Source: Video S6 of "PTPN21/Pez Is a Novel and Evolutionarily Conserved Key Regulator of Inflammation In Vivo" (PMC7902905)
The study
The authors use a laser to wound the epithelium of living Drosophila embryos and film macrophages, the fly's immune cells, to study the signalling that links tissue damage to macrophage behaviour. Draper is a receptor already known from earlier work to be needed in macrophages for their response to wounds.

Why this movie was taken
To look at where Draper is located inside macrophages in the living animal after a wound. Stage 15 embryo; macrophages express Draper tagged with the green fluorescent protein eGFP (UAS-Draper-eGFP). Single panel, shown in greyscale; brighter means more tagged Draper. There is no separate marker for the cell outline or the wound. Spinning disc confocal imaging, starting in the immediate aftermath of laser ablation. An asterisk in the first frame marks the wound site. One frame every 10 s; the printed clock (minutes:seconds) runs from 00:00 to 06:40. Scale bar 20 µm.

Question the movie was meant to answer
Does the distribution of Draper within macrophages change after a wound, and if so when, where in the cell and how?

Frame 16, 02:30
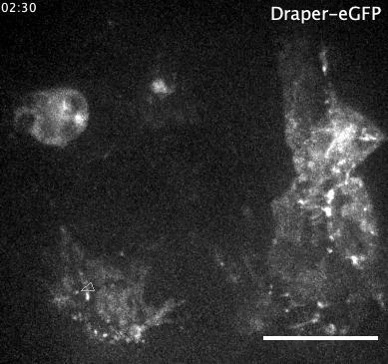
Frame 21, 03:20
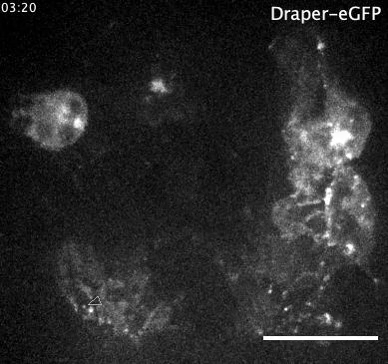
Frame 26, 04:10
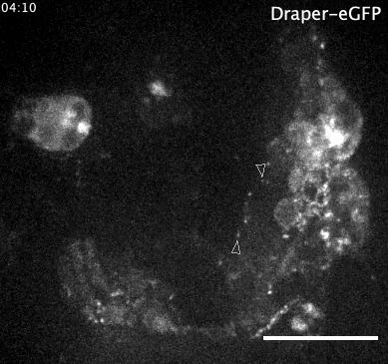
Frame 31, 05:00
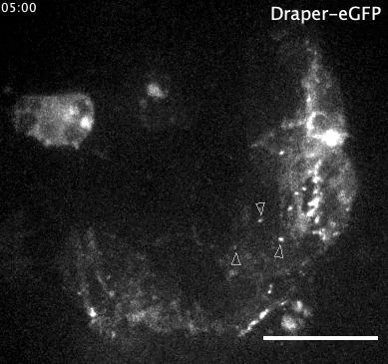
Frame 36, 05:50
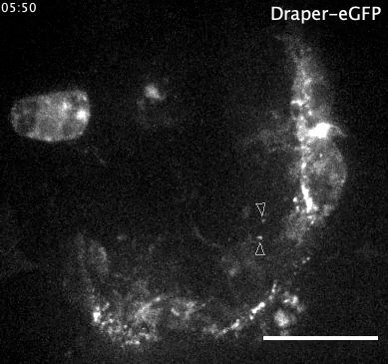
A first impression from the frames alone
Draper resolves into a row of separate puncta along a wound-facing edge, then the row dissolves inward one punctum at a time. Seen: from about 03:50 to 04:10 a beaded row roughly 10 µm long appears where the lamella is otherwise almost too faint to see. From 04:20 individual puncta leave it at different times toward the cell body, the lower arrowed one covering 7-8 µm by 05:00. Inference: receptor is clustered at the front by a wound cue and then removed from it, by endocytosis or retrograde flow. It is the only clearly wound-oriented pattern in the movie. Against: a ruffling or folding edge gives beads too, and no membrane marker confirms that this is the edge.

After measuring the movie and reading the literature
Damage receptor beads form, then run inward
In one filmed fly macrophage pair, about four minutes after a wound, the damage receptor Draper gathers into a short row of about five dots at the edge facing the wound and the dots then move to the cell body at slightly different times, as the authors themselves reported from this movie.

Macrophages need the receptor Draper to respond to a wound. The first reader saw Draper-eGFP resolve into a row of dots on a wound-facing edge about four minutes after wounding, and the dots then leave inward. What cannot be tested comes first: there is no unwounded Draper movie and no membrane, actin or endocytic marker, so neither the cause nor the mechanism can be decided here.
The observation holds, for one row in one movie. With the printed arrowheads masked, a strip along the edge holds none or one peak in frames 14-23 and three to six in frames 24-29; the cell-free wound interior never exceeds two. The row is 9.9 µm long in frame 25 and sits on the edge of the faint lamella. That edge is there before the row and stays put afterwards, so the dots move relative to it.
Five dots were linked by hand and a sixth followed later; all six move toward the cell body. Departures spread over 30-40 s, but two dots leave in the same 10 s interval, so 'one at a time' is too strict. The cleanest dot is nearly still for 20 s, then covers 7.1 µm in 40 s; the later dot takes 80 s over a similar distance. Sustained brightening holds in only two of five dots. A faint edge patch stays where it is from frame 14 to 36, so not everything in the row leaves. 'Dissolves' therefore means that the dots travel away.
The interpretation is partly supported. Clustering at the edge and inward movement are seen. That a wound cue causes it is untested here, and two measurements caution against it: a dot moves in the lower-left cell by 01:20, and another beaded line at the lower right lasts over two minutes. Endocytosis and retrograde flow are not distinguished. Published mean actin flow in fly macrophages is 3.2 µm/min, slower than these dots, but it comes from dispersing cells and the later dot is only about twice that fast.
The source paper reports the event. The legend of this movie says that puncta form near synchronously at the leading edge about four minutes after wounding and flow toward the cell body; Figure 3C-E and S2I-J show stills, kymographs and co-localisation with Pez. What remains is dot-by-dot detail from a single row. The finding is real and is the authors' own.

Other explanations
1. Ruffle or fold seen as beads, about 5%. For: no membrane marker, and a faint patch at the edge persists without moving. Against: compact dots travel about 7 µm while the edge stays put, and Pez-mCherry co-travels with Draper in the paper.
2. Lamella retraction carrying the dots, under 5%. Against: the intensity step is fixed in frames 24-33.
3. Noise, arrow graphics or bleaching, under 2%. Arrow graphics did inflate my first count; the rise survives masking. Median background falls from 62 to 23, opposite to the dots' appearance.
4. Endocytic carriers versus surface clusters on actin flow: cannot be separated (untested).
5. Wound-independent edge clustering, about 15% as a contributor. An arrowed dot moves in the lower-left cell by 01:20-01:30, and a second beaded line of about 10 µm at the lower right persists through frames 24-38; neither dissolves like the row. The first reader's own refutation test, equal rows in unwounded cells, cannot be run.

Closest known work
PMC7902905 (opened): the source and nearest paper; same event, time, place and direction. Left as new: only dot-by-dot details from one row (departure spread of 30-40 s, a pause, brightening in 2 of 5).
PMC4398973 (opened): hemocyte actin flow 3.2 ± 1.8 µm/min; nothing on Draper in the passages read.
PMC4503800 (opened by word search): Draper in macrophage wound response; no passage on puncta or clusters returned.
PMC8092387 (opened by word search): review stating that clustered Draper is rapidly phosphorylated after ligand binding; does not describe this row in the passages read.
PMC12936205 (abstract only): inward movement of receptor microclusters on retrograde actin flow in lymphocytes, the same known kind.
The S2-cell Draper clustering paper (source's ref 20) was not found by search.

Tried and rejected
Edge retraction: rejected, the step is fixed. Arrow graphics: my first detector counted them; recounted with arrows masked. Bleaching: rejected. Brightening as a general feature: rejected, 2 of 5. 'One at a time': narrowed, two leave in one interval. 'Only wound-oriented pattern': not upheld as a test, since other beaded lines exist. First link of the middle dot: rejected and relinked. Kymograph y190-206: not used, arrowheads cross it. Orientation fit of the lower-right line: unstable, used only for persistence. Pez movie viewed, not tracked.

